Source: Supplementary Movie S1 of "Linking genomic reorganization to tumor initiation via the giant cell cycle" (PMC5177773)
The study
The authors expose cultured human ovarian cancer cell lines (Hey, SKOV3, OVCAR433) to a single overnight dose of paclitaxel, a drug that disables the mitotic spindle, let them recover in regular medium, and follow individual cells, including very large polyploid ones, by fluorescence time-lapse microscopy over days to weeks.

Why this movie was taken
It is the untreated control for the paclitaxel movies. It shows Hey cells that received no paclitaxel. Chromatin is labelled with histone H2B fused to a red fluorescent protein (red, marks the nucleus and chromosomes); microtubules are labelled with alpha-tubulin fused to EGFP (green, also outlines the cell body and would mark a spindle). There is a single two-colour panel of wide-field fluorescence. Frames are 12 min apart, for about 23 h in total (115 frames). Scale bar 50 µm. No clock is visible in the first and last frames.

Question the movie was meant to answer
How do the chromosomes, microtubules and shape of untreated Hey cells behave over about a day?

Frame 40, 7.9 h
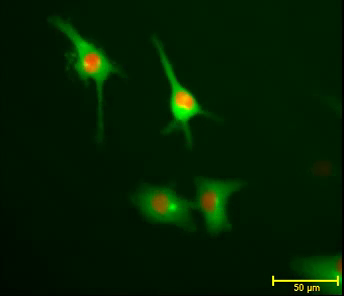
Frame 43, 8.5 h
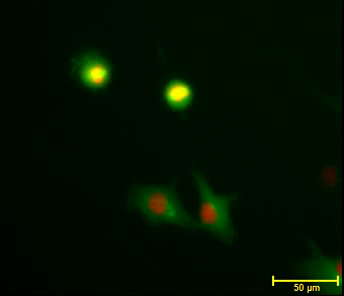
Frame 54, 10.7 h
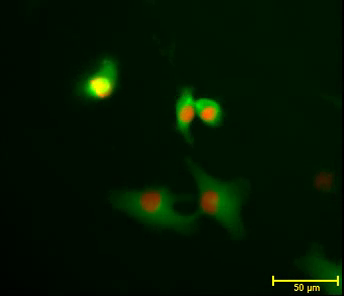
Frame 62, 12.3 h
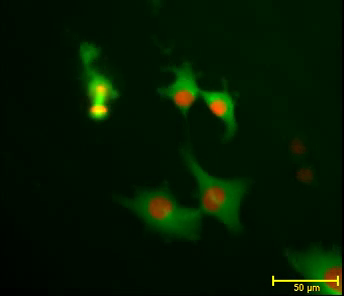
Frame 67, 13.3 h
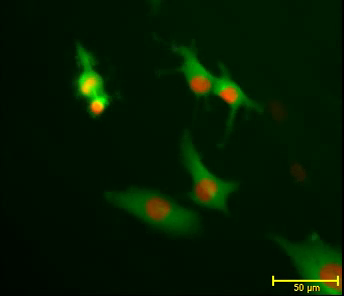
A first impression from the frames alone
One untreated cell spends nearly 4 h in mitosis with a turning plate, then divides in two. Seen: this cell rounds at 8.3 h, shows an H2B bar by 8.7 h, then a disc, then a bar that turns by tens of degrees between 12 min frames. It starts anaphase only by 12.1 h. Its neighbour rounds one frame later and finishes in about 1 h, so a field-wide cause such as temperature or light is a weak explanation. At 10.7-11.7 h H2B sticks out past one edge of the tubulin mass. Established: unattached kinetochores sustain the spindle checkpoint, and mitoses much longer than normal can later arrest p53-competent daughters. Inference: a few unaligned chromosomes or a mobile, off-centre spindle delayed a cell that then satisfied the checkpoint. In a drug-free control, this sets the background rate against which paclitaxel delays must be judged.

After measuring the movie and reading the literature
One untreated cell divides about four times slower
In the drug-free control movie, one of the four cells whose division could be timed stayed in mitosis about 3.8 hours while the other three took about an hour or less, yet it still split into two; why it was slow was not tested, and long mitoses are already known in untreated ovarian cancer cells.

The cause of this delay cannot be tested here: there is no kinetochore or checkpoint marker, no depth and no change of light dose. What can be checked is the timing, and it holds. A cell normally stays in mitosis only until its chromosomes are attached to both spindle poles. The left upper cell condenses and rounds at frame 42 and separates its chromosomes at frame 61, 3.8 h later. It is 1 of 4 timed cells: the right neighbour and the lower cell each take 1.0 h, and a dim cell at the right edge, dividing during the delay, 0.6-0.8 h. A cause acting alike on the whole field is therefore unlikely, and the movie has no drift or repeated frames that could mimic a delay. A shared stress to which one cell was more sensitive is not excluded.

The chromosome mass also turns: a short bar, a disc for about an hour, then a bar that changes angle by tens of degrees between frames. The lower cell's plate holds steady; the right cell's is too broad early on for its angle to count. The slow cell forms its sharpest plate one frame before an orderly two-way anaphase.

Late attachment of some chromosomes fits best, at about 45%. A stray spot at frame 59 agrees. Against it, a disc may be a complete plate seen end-on, the right cell divided on time with a similarly broad mass, and bright pixels are clipped. The cell also carried a crumpled lobe before mitosis, never became a simple ball and swung on a stalk. So part of the turning may be the whole cell tumbling, and poor rounding may have added to the delay or followed from it. Light damage is possible, though its reported average effect is minutes.

In the other drug-free movie, three Hey mitoses took about 0.75, 1.25 and 2.0-2.25 h. Thus 1 of 7 untreated mitoses was this long, which is too few for a rate. One paclitaxel survivor was round for only 2.2-2.4 h but exited in several directions.

The paper calls untreated mitosis traditional and pictures the fast lower cell; I found no mention of the slow one in the passages read. Drug-free ovarian cancer cultures are already reported to have protracted, skewed mitotic times, attributed to the checkpoint. This is one more case of a known kind: a caution about a control, not a new phenomenon.

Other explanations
1. Incomplete rounding or tethering. Lobe present before mitosis and cell never a simple ball; the round part swings about a stalk at 57-61, so some turning may be whole-cell tumbling. Main cause of delay about 0.2; contributor to turning about 0.5. Against: one cell, untested; the lobe could also grow because of the delay.
2. Light damage or reporter load, possibly in a susceptible cell: about 0.2. Light is known to prolong mitosis, but in RPE1 averages of 28.8 versus 19.8 min, far smaller. Against: the fast right neighbour was brighter in H2B before mitosis (mean 216-225 versus 192-199, frames 38-40, partly saturated). Needs a light-dose series, not available.
3. Inherited damage, replication stress, abnormal centrosomes or tetraploidy: about 0.1; untestable here.
4. Splice, tracking or focus artefact creating the delay: under 0.02; the cell is continuous through frames 41-62.
5. Field-wide cause acting alike on all cells: under 0.03.

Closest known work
Nearest opened: PMC7018727 (passages). Drug-free patient-derived ovarian cancer cells with GFP-H2B, at least 100 cells per model, nuclear breakdown to anaphase: mitosis 'protracted' with 'a profound range, often with skewed distributions', consistent with checkpoint delay; chromosome alignment often protracted. Same: untreated ovarian cancer, histone label, long tail. Differs: not Hey; hour values and any plate turning not seen by me. What is left as new: one Hey example with a turning plate and a carried lobe, undocumented in the source text read.
PMC10620154 (passages): light prolongs mitosis and delays alignment in RPE1. Same: possible cause. Differs: minutes on average.
PMC5732777 (passages): control HeLa cells take 42 min; gives the normal scale.
PMC7423972 (abstract only): limited rounding harms spindle assembly; bears on rival 1.
PMC4946878 (abstract only): prolonged mitosis can trigger p53-dependent arrest; daughters' next cycle is not filmed here.

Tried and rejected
Drift and repeated frames: none. Off-centre spindle: H2B to bright-tubulin distance is 0.8-3.2 px in the slow cell but also 1.3-1.7 px in the fast lower cell (frames 24-28), and the lobe and clipping pull it, so not accepted. Red outside green as proof of stray chromosomes: not accepted, channels clipped. Low H2B axis ratio as proof of misalignment: not accepted, the on-time right cell is also broad. Slippage: unlikely, two ordered H2B bars separate with a green midzone. Figure 3E as mitotic duration: rejected. Unequal daughters: focus differs, not claimed.

